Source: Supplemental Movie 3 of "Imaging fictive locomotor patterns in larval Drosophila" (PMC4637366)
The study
The authors dissect the central nervous system out of third-instar Drosophila larvae, so that it has no sensory feedback, image its motor activity with a calcium sensor, and compare this with the movements of intact larvae.

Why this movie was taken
It is part of the basic description of spontaneous activity in the isolated, unstimulated CNS. GCaMP3 (brighter when calcium rises) is expressed with OK371-GAL4 in all glutamatergic neurons, including all motor neurons. Imaging is wide-field epifluorescence at 5 or 10 Hz, dorsal side up; the study analyses thoracic and abdominal segments of the nerve cord. Left panel "Raw": raw fluorescence; right panel "DF": apparently change in fluorescence, in a tilted frame. Colour is intensity (colour bar, top right), not separate markers. The words "Posterior" (blue), "Anterior" (red) and "Asymmetric" (grey) are the authors' event labels; a coloured square can appear above a label. The clock runs from 00:00 to 00:39, probably minutes:seconds. The vertical white scale bar's length is not stated for the movie.

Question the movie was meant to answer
Where along the nerve cord, when, and on which sides does the calcium signal change, and does activity in one region spread to others?

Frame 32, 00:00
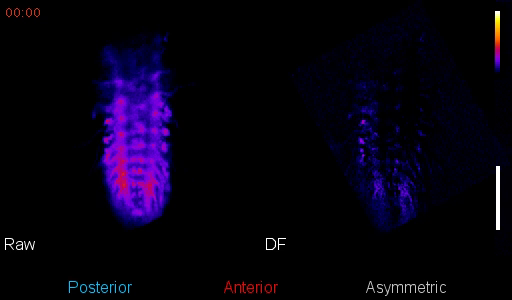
This is the isolated ventral nerve cord of a third-instar larva, a chain of thoracic and abdominal segments that each hold paired pools of motor neurons. GCaMP3 reports calcium in these cells and in glutamatergic interneurons, whose terminals mingle with motor dendrites in the neuropil; the raw signal shows the segmental repeats and some nerve roots leaving the sides. Motor neurons excite body-wall muscle with glutamate, while central glutamate is often inhibitory in flies. In intact larvae, forward crawling sends contraction from tail to head, backward crawling reverses it, and head sweeps and turns involve left-right differences at the front. With sensory feedback and muscles gone, any organised pattern must come from central circuits.

The cord is now fairly quiet, and no event is marked. The change signal is weak in the thorax, modest in the neuropil on both sides of the posterior abdomen, and stronger in a row of segmentally spaced spots on one side of the mid-abdomen, probably motor neuron cell bodies or their processes. The higher posterior raw signal may partly reflect dense labelled processes rather than firing. One frame cannot show whether calcium is rising, or decaying from an earlier event, or whether it will spread.

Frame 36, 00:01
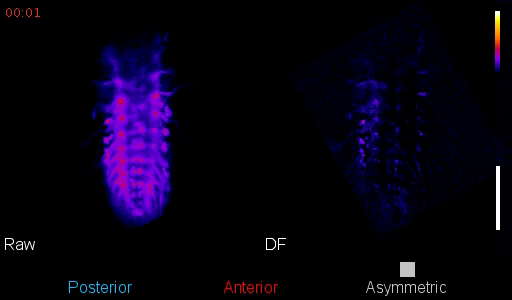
Activity is now shifting forward: glutamatergic neurons in the thorax and most anterior abdomen gain calcium while those in the posterior abdomen lose it. The front starts on both sides. In the raw signal, the two foremost foci opposite the row of spots rise about as much as their partners, and the nerve roots there brighten clearly, consistent with motor output. The sides differ in extent instead: on the side that carries the spots the rise reaches further back, and the authors mark an asymmetric event. The change signal shows little on the opposite side because its subtracted baseline there lies above the resting level. With no sensory input, the bias must come from central circuits, perhaps those that drive head sweeps or turns in the intact larva.

The posterior neuropil fades on both sides, so its earlier signal was partly calcium left from recent firing, now being cleared and released by GCaMP3. No band of activity crosses the mid-abdomen between the two, so a link is unproven. The mid-abdominal spots barely change, which suggests sustained calcium or a baseline offset rather than a burst.

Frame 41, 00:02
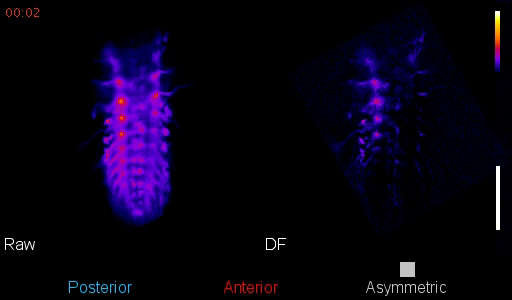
The asymmetric event is growing into strong recruitment of one side of the front of the cord. A chain of segmentally repeated neuropil foci, from the thorax into the anterior abdomen, gains calcium on the favoured side. Each focus is probably where motor dendrites and glutamatergic terminals are densest in a hemisegment. The foremost foci rise first and most, and those one to three segments behind follow later and more weakly. This graded start could be a drive that falls off with distance or the beginning of a backward-moving recruitment; GCaMP3's slow response blurs such short delays.

The opposite side is still active, but only at the very front. Its two foremost thoracic foci keep gaining more slowly, its nerve roots are brighter than those on the favoured side, and the segments behind do not join. Motor axons on both sides therefore probably fire, and the two sides are unequal in extent rather than strictly alternating. Crossed inhibition could be limiting the opposite side, but weaker excitation would look the same.

Posterior abdominal calcium has almost returned to baseline and the lateral mid-abdominal spots hold steady, so the activity has not spread to the tail.

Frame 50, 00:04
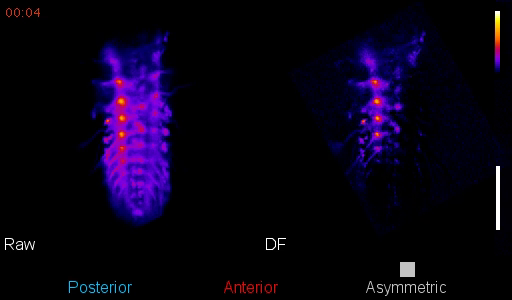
The one-sided drive is strengthening, and the two sides now move in opposite directions. Calcium climbs in the thoracic and anterior abdominal foci on the favoured side, while the opposite thoracic foci turn from rising to falling and the nerve roots there dim with them, so motor output on that side is probably stopping; only its most anterior patch persists. This reversal fits crossed inhibition better than weak excitation alone, though loss of drive to that side would also explain it.

On the favoured side, recruitment moves backward by delay as well as by strength. The foci one to three segments behind the foremost ones now gain about as fast as these do, and a further abdominal focus starts to rise weakly. The front does not empty as they join, so this is a growing active zone rather than a travelling band, and the posterior abdomen stays near baseline. Nerve roots on this side remain visible, consistent with motor output.

Spots just across the midline from the active foci also brighten, with fine processes curving back toward the favoured side. They are probably cell bodies of motor neurons that serve the favoured side from across the midline, as some RP motor neurons do in the embryo [PMC2736389]. The front lateral spot brightens clearly and those behind it rise slightly, so they are not simply a fixed baseline offset.

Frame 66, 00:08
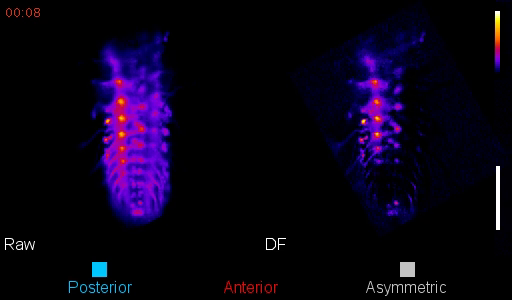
A second centre of activity starts at the tail just as the one-sided anterior event passes its peak. Near the clock's seventh second, glutamatergic neurons at the posterior tip begin gaining calcium in small clusters near the midline, and the authors add a posterior mark. Within about a second the neuropil of the posterior abdomen and faint arched processes, probably motor axons or dendrites, begin to rise on both sides. In intact larvae, forward waves start at the tail, so this may be an early wave, but nothing has travelled forward yet.

The favoured-side foci climb until about the seventh second and then turn down nearly together, within about half a second of the first tail signal. Only the most posterior of them is still rising slightly at that time. They were recruited one after another from the front, yet peak at about the same moment, so one active zone grew backward and was then switched off as a whole. It fades before the tail, leaving a weak zone between, which favours separate posterior initiation over spread. The tail could be suppressing the front, or both could follow a hidden shared signal.

Lateral spots on the favoured side brighten later than the neuropil, as expected for motor neuron cell bodies with slow calcium build-up. The opposite thorax's remaining anterior patch fades, deepening the asymmetry.

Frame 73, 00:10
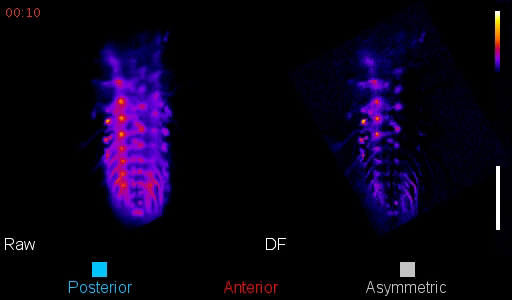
The tail event is now recruiting the posterior abdomen on both sides while the anterior event loses strength. Calcium climbs in the neuropil of several posterior segments, faster in the last second, and in the arched processes, whose sharp outlines show earlier in the change signal but whose raw signal rises almost in step with the neuropil. Their joint rise makes firing in motor neuron processes a better explanation for the arches than tissue movement. The main midline spot near the tip weakens, while the cluster at the very end holds its level, so the strongest gain now lies forward of where activity began, as expected early in a forward wave. The segments light up too closely together to establish a clear travelling front.

The favoured-side thoracic and anterior abdominal foci dim gradually, a decline that was under way before the posterior neuropil rose strongly. The posterior circuit may be suppressing the anterior one, but the one-sided drive could simply be ending. The mid-abdominal foci between them also dim, so the two centres have not merged. The lateral spots outlast the neuropil signal, consistent with slow calcium clearance from cell bodies.

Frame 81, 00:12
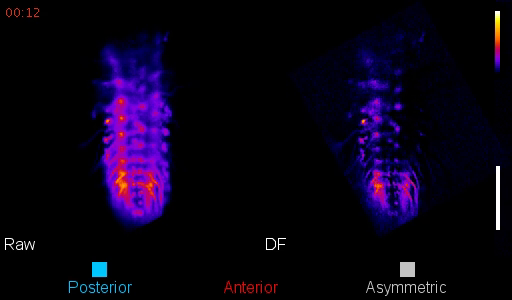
The posterior abdomen is now the dominant active region, with its circuits driving both sides together while the anterior event keeps decaying. Neuropil calcium jumps in the first half of the interval, slows, then climbs again, filling the inner ends of the arched processes and a thin transverse link across the midline. This fits synchronous bilateral drive, perhaps helped by crossing neurons, although the link could simply be motor dendrites that cross the midline. The favoured side is somewhat brighter, so some left-right bias may persist.

The peak mostly grows in place. Only neuropil at its front edge brightens late, about one segment forward, while the mid-abdominal foci ahead do not join. This is at most a slow forward advance, and gradual build-up within already recruited segments would look similar.

Thoracic and anterior abdominal foci fade smoothly with no re-excitation, as expected when firing falls and calcium is cleared. Competition between the two centres remains possible, but the timing alone cannot prove it. The front lateral spot still stays bright.

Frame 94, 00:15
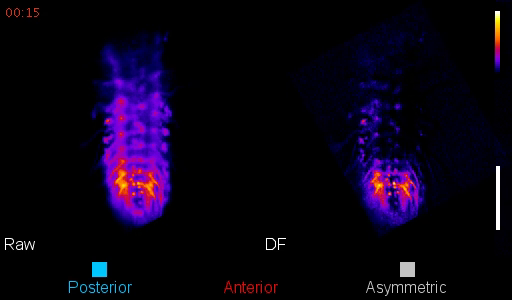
The posterior circuits are now driving both sides almost equally, and the burst is approaching a plateau without moving forward. Neuropil calcium climbs through the first two seconds or so and then nearly levels off, with the opposite side gaining slightly more, so the small left-right bias at the tail narrows. Paired spots beside the midline brighten in the same segments about two to three seconds behind the neuropil. They are probably dorsal motor neuron cell bodies, where calcium builds up more slowly than in fine processes, though later-recruited neurons would look similar. A lateral patch near the tail on the opposite side also brightens late, perhaps more cell bodies of this kind.

The front edge of activity holds its position while the mid-abdominal foci ahead keep dimming, which weakens the case for a slow forward advance. This looks more like a local posterior burst, or a wave that has failed to propagate so far.

The anterior event is mostly decay now, though still marked asymmetric. The front lateral spot continues the slow decline it began near the eighth second, as expected for a cell body that clears its calcium more slowly than the neuropil.

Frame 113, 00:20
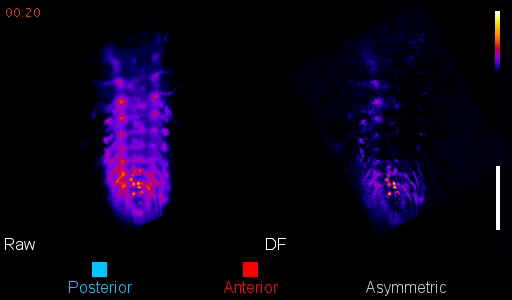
Activity is switching from the tail back to the front. The posterior circuits hold their bilateral burst until about the 17th second, then neuropil calcium sags and, around the 19th, drops quickly on both sides. The paired midline spots lose calcium more slowly than the neuropil around them, which supports reading them as cell bodies that clear calcium slowly, though continued firing in them is possible.

The asymmetric mark ends near the 16th second, and by the 19th the authors mark an anterior event. Thoracic and anterior abdominal foci then regain calcium, the foremost slightly first. The favoured side leads by about half a second, but the opposite foci follow with a comparable rise in the raw signal and nerve roots stand out on both sides, so this drive is bilateral.

The posterior burst weakens for almost two seconds before the front visibly rises, but its steep fall coincides with the start of that rise. No band crosses the mid-abdomen. This fits a local burst ending and separate anterior initiation better than a forward wave. Release from posterior inhibition could start the front, and the front could then speed the tail's decline, but both are guesses.

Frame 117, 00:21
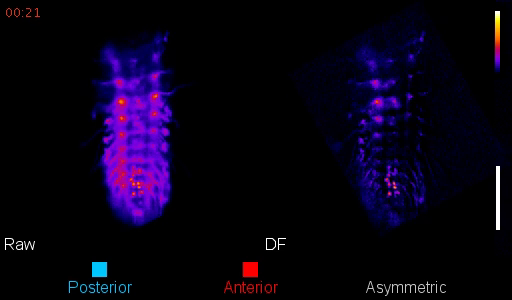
The front of the cord is now being recruited on both sides while the tail burst drains away. Calcium climbs in the thoracic and anterior abdominal foci of the favoured side and spreads toward the midline within those segments, perhaps into other dendrites or cell bodies. Opposite foci started about half a second later but now gain faster in the raw signal, so the drive is bilateral. They emerge late and weakly in the change signal only because its subtracted baseline there sits well above their resting level.

The rise is later as well as weaker in foci nearer the mid-abdomen, on both sides, by a few tenths of a second per segment. This could be the start of a backward wave, as in backward crawling, or a drive that falls off with distance; the front keeps rising, so no separate band has moved through the segments.

Posterior neuropil and arched processes fade on both sides, while the midline cell bodies lose a smaller share of their calcium. The posterior and anterior marks therefore overlap mainly because tail calcium is still clearing, though some firing may continue there.

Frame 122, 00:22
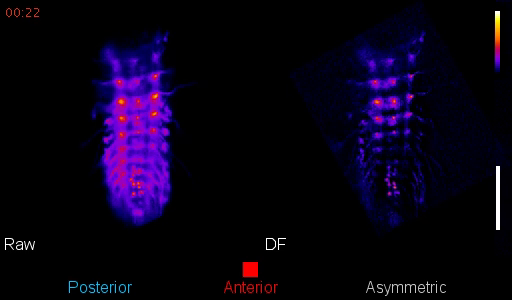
The anterior drive is now fully bilateral, while the tail event ends. Over about a second, calcium climbs steadily in the opposite thoracic and anterior abdominal foci, in both raw and change signals, and the nerve roots on that side stay bright, consistent with continued motor output there. The favoured-side foci, active slightly earlier, gain less. In the raw signal the opposite foci reach about the same brightness and have risen further from rest, so the left-right difference is gone.

Small spots at the midline of these same segments sharpen a few tenths of a second after the neuropil, repeating at shorter delay the order seen at the tail. They lie level with the foci and differ from the cells beside the midline that lit up in the one-sided event, so the bilateral drive engages another set of neurons or crossing processes. Cell bodies filling with calcium more slowly than fine processes would explain the delay, although later-recruited cells would look the same.

Foci one or two segments further back gain weakly without any loss at the front. Recruitment is therefore broadening with falling strength; a backward wave is still possible but unproven.

Posterior neuropil keeps emptying and the tail's midline cell bodies dim gradually. The authors drop the posterior mark, supporting the view that this overlap was mostly residual calcium.

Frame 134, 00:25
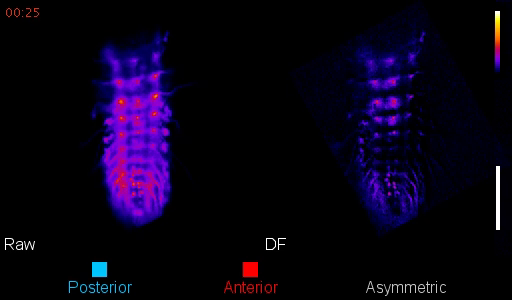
The tail circuits are starting a second burst as the anterior drive runs down. Thoracic and anterior abdominal foci peak near the 23rd second, stay close to that level until about the 24th, and then lose calcium on both sides. The midline spots in those segments dim less than the favoured-side neuropil, as expected if they are slowly clearing cell bodies.

Posterior neuropil and arched processes stop falling and begin to rise together shortly after the 23rd second, when the front is at its peak, and the authors restore the posterior mark about a second later. The arches stand out first in the change signal, but the raw signal shows no clear lead. The neuropil then rises faster in the last second on both sides, somewhat more strongly on the favoured side, and without a clear initial flare at the tip. The tail's midline cell bodies have not clearly re-brightened.

The mid-abdominal foci weaken, so no backward wave has connected the two regions. The tail again starts at the moment the front peaks, as in its first burst. It therefore need not wait for release from anterior inhibition; the tail may suppress the front, or the two may cycle independently.

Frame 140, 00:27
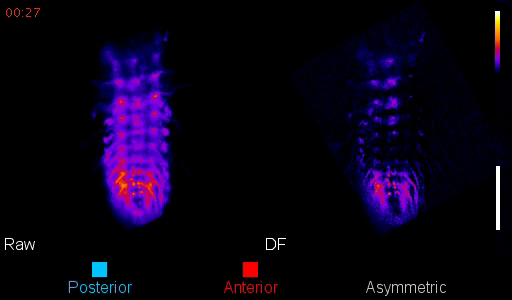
The posterior circuits are building their second bilateral burst while anterior calcium decays. Neuropil in the posterior abdomen climbs steadily on both sides throughout the interval. The favoured side leads and reaches the higher level, but the opposite side follows closely, so the small left-right bias seen in the first tail burst has returned. The same segments and arched processes light up again, suggesting that one local circuit is being re-engaged rather than a new group recruited.

The segments nearest the tail are ahead and those in front of them lag by several tenths of a second, on both sides. This burst therefore starts with a short forward progression, as a forward wave would, although it remains within the posterior segments.

The tail's midline cell bodies brighten only slightly and late, consistent with slow calcium build-up, though out-of-focus neuropil light could add to them.

Thoracic and anterior abdominal foci fade smoothly on both sides, so the anterior mark now largely covers residual calcium, and the mid-abdominal foci keep dimming. The alternation of tail and front has now repeated, which makes coupling between them more plausible, but inhibition and independent cycling remain unresolved.

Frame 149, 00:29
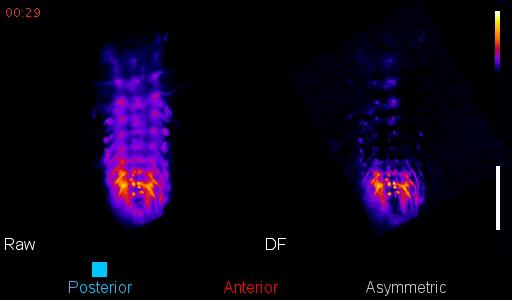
The second tail burst nears its height while the front finishes shutting down. Posterior neuropil calcium climbs quickly on both sides until about the 28th second and then more slowly, still rising at the end. The opposite side gains as much as the favoured side and reaches about nine-tenths of its rise, so the drive is close to symmetric. The tail's paired midline spots now brighten clearly, one to two seconds behind the neuropil, which strengthens their reading as slow-filling cell bodies, probably of dorsal motor neurons. A lateral patch near the tail on the opposite side brightens late as well, as it did in the first burst.

A faint transverse band strengthens just ahead of the burst, later than the neuropil behind it. Scattered light would have risen in step with the burst, so this is more likely weak, delayed recruitment of about one more segment. The mid-abdominal foci beyond it do not join, and the short forward progression goes no further.

At the front, neuropil keeps fading and midline spots outlast it, as expected for residual calcium in cell bodies. The authors end the anterior mark, leaving the tail active alone.

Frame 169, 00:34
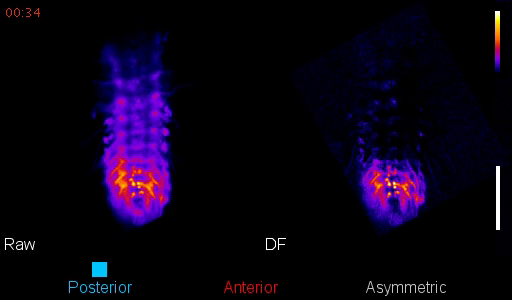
The posterior circuits hold their second bilateral burst for about three seconds and then begin to let it go. Neuropil calcium stays near its peak on both sides from about the 30th to just after the 32nd second and then sags about equally on the two sides. Firing there is probably weakening, although most of the signal remains.

The paired midline spots peak at about the same time and dim by only a slightly smaller share than the neuropil, so over this short decline they do not yet separate slow-clearing cell bodies from the processes around them. The lateral patch near the tail on the opposite side keeps brightening through the plateau and persists, perhaps more slow-filling cell bodies or late-recruited neurons.

The burst's front edge does not advance beyond the weakly recruited segment ahead of it, so this sustained drive has launched no complete forward wave. Thoracic and anterior abdominal midline spots keep fading and no new anterior event follows yet, so if the tail suppresses the front, its partial decline has not been enough to release it.

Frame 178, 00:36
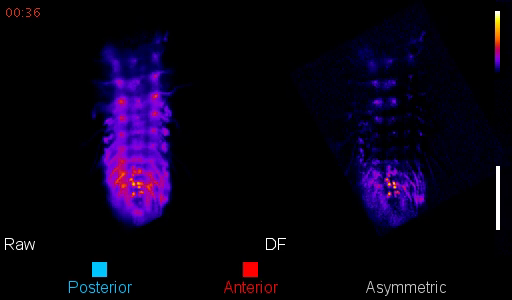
The cord is switching from tail to front a second time. Posterior neuropil and arched processes lose calcium on both sides, slowly at first and faster over the last second, while the tail's paired midline cell bodies and the lateral patch on the opposite side lose a smaller share of theirs, as expected where calcium clears slowly.

Foci in the thorax and anterior abdomen start rising only once the tail has been declining for two to three seconds, near the 35th to 36th second, and the authors mark an anterior event. In the raw signal the two sides start almost together and the opposite foci gain at least as much as the favoured ones; the change signal under-reports them. A nerve root stands out on the opposite side, consistent with motor output, so the drive is again bilateral. The midline spots follow by about half a second.

The front followed the tail's decline after the first burst too, which fits release from posterior inhibition, although independent cycling remains possible. The tail's fall steepens as the front rises, as it did then. The rise starts later and is weaker toward the mid-abdomen and no band crosses it, so the front probably starts locally rather than receiving a forward wave.

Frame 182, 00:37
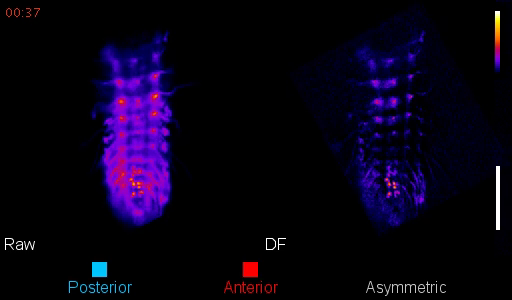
The anterior circuits are now recruiting both sides of the thorax and anterior abdomen while the tail burst drains away, as in the previous anterior event. Over about a second, calcium climbs steadily in the foci of both sides and in the midline spots. The opposite foci gain more than the favoured ones in the raw signal and now emerge in the change signal too, along with a nerve root there, consistent with motor output. Their weaker look in the change signal reflects its high baseline on that side, not a weaker drive.

The foremost foci lead, and those one or two segments further back rise later and more weakly, on both sides. The delay, a few tenths of a second per segment, repeats the order of the previous anterior event. It fits the start of a backward wave that has not left the front, or a drive falling off with distance.

Posterior neuropil loses calcium faster than the arched processes on the opposite side, and the tail's midline cell bodies dim only modestly. The posterior mark therefore again probably covers mostly residual calcium, and no activity bridges the cord between the two regions.

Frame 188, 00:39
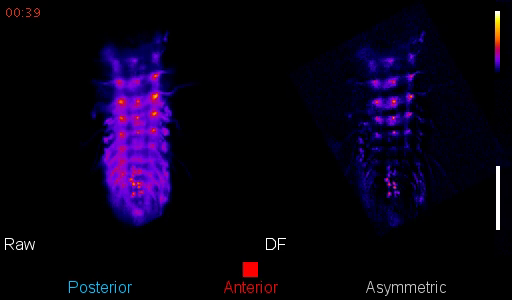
The front of the cord is now active on both sides and the tail burst is ending, so the second switch from tail to front is nearly complete. Over one to two seconds, opposite-side thoracic and anterior abdominal foci climb steadily in both signals and a nerve root there stands out, consistent with motor output. Favoured-side foci gain much less, and in the raw signal the opposite foci are now the brighter ones. This reverses the bias of the first event, so the cord is not fixed on one side. Midline spots in these segments keep brightening and sharpen, as expected for slow-filling cell bodies.

Foci one segment further back strengthen modestly while those beyond stay weak, so no backward wave is established before the movie ends.

Posterior neuropil empties almost completely, its midline cell bodies fade slowly, and the authors drop the posterior mark. In this movie, the isolated cord alternates between tail and front without a visible wave joining them. Alternating anterior and posterior bursts that fail to become waves are known from other isolated cords [PMC12088524]. Its circuits can therefore produce and switch regional bursts without sensory feedback; whether mutual inhibition or a shared timing source links them remains open.

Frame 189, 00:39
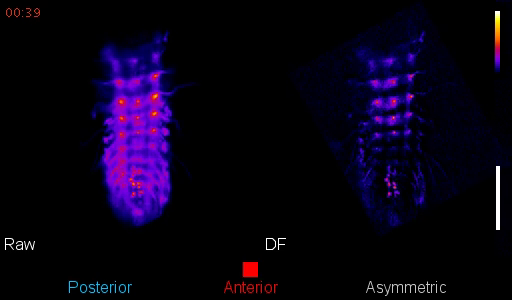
The anterior circuits hold their bilateral activity over this last fraction of a second, with no change beyond the flicker between neighbouring frames. Calcium in the thoracic and anterior abdominal foci and midline spots stays about level on both sides. The earlier climb may therefore be reaching a plateau, but the interval is too short, given GCaMP3's slow response, to tell steady firing from a brief pause in the rise.

The weak foci toward the mid-abdomen do not strengthen and no band moves backward, so a backward wave remains unproven when the movie stops. At the tail, the neuropil stays dark in the change signal while the paired midline cell bodies remain visible, consistent with calcium left from the burst rather than renewed firing. The movie ends with the front active alone, too early to show whether a third tail burst follows.

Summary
The isolated nerve cord produces bursts of activity from its central circuits, with no sensory feedback. GCaMP3 reports calcium in motor neurons and glutamatergic interneurons, rising first in neuropil and later in probable cell bodies. At 00:00 the tail is already losing calcium from earlier activity. The front then starts on both sides, but from about 00:03 the opposite side switches off while the favoured side climbs to a peak near 00:07 and decays by about 00:16. The tail becomes active from about 00:07 and sustains a bilateral burst until about 00:17–00:19. The front then activates on both sides (about 00:19–00:24), the tail bursts again (from about 00:23–00:24, near its peak 00:30–00:32), and the front reactivates from about 00:35 until the movie ends. Favoured-side segments in the first event are recruited front to back, about 0.7 s apart, but peak together; the bilateral anterior events show shorter delays, and the second tail burst a short tail-to-head delay. Brightening nerve roots suggest motor output. In other isolated cords, one-sided anterior events are called fictive head sweeps and posterior bursts aborted forward waves [PMC9018013]; anterior bursts are read as aborted backward waves, and the two can alternate [PMC12088524]. The events here fit those classes, although no muscles show the movement.

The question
The movie answers where, when and on which sides clearly at the regional scale. Calcium is raised on one side of the front at 00:10, while the tail starts up; on both sides of the front at 00:21 and 00:39; and on both sides of the tail at 00:34. The raw signal is the better guide to sides: the change signal subtracts too high a baseline from the opposite front, where the raw rise in both bilateral events equals or exceeds that of the favoured side. Spread is answered partly. Recruitment extends a few segments from each end with delay and falling strength, but no band crosses the mid-abdomen, so no complete forward or backward wave appears. In another of the authors' movies, full waves cross an isolated cord at about 0.7 s per segment and are plain to see, so a strong wave would not have been missed. Slow GCaMP3, out-of-focus light and unlabelled neurons could still hide weak links. Alternation suggests coupling, but one preparation over 39 seconds cannot establish it.

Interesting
First, the one-sided and bilateral anterior events light up different cells. Lateral spots on the favoured side, and cells just across the midline with processes curving toward that side, brighten in the asymmetric event (00:10) but hardly or not at all in the bilateral ones (00:21, 00:39), when small spots at the midline appear instead. Turning-like activity may engage different motor neurons. The difference is clear, but confidence in its meaning is moderate to low, with only one asymmetric event. Sparse labelling of identified motor neurons across many events would test this.

Second, the same paired midline spots outlast the tail neuropil after both bursts (00:21, 00:39): they take about 5–6 s to lose half their signal, against about 3–4 s for neuropil. Slow calcium clearance in cell bodies is likely, but continued firing is possible. Patch recording during imaging, or a faster indicator, would separate these.

Third, the switches follow a repeated order. Both tail bursts start within about half a second of the front's peak, whereas the front restarts only two to three seconds after the tail has begun to decline, and the tail's fall then steepens. Each end may suppress the other, with the tail holding the front off for longer. Confidence is low, with two full switches in each direction. Optogenetically silencing or exciting tail interneurons and measuring front onset, and the reverse, would test this.

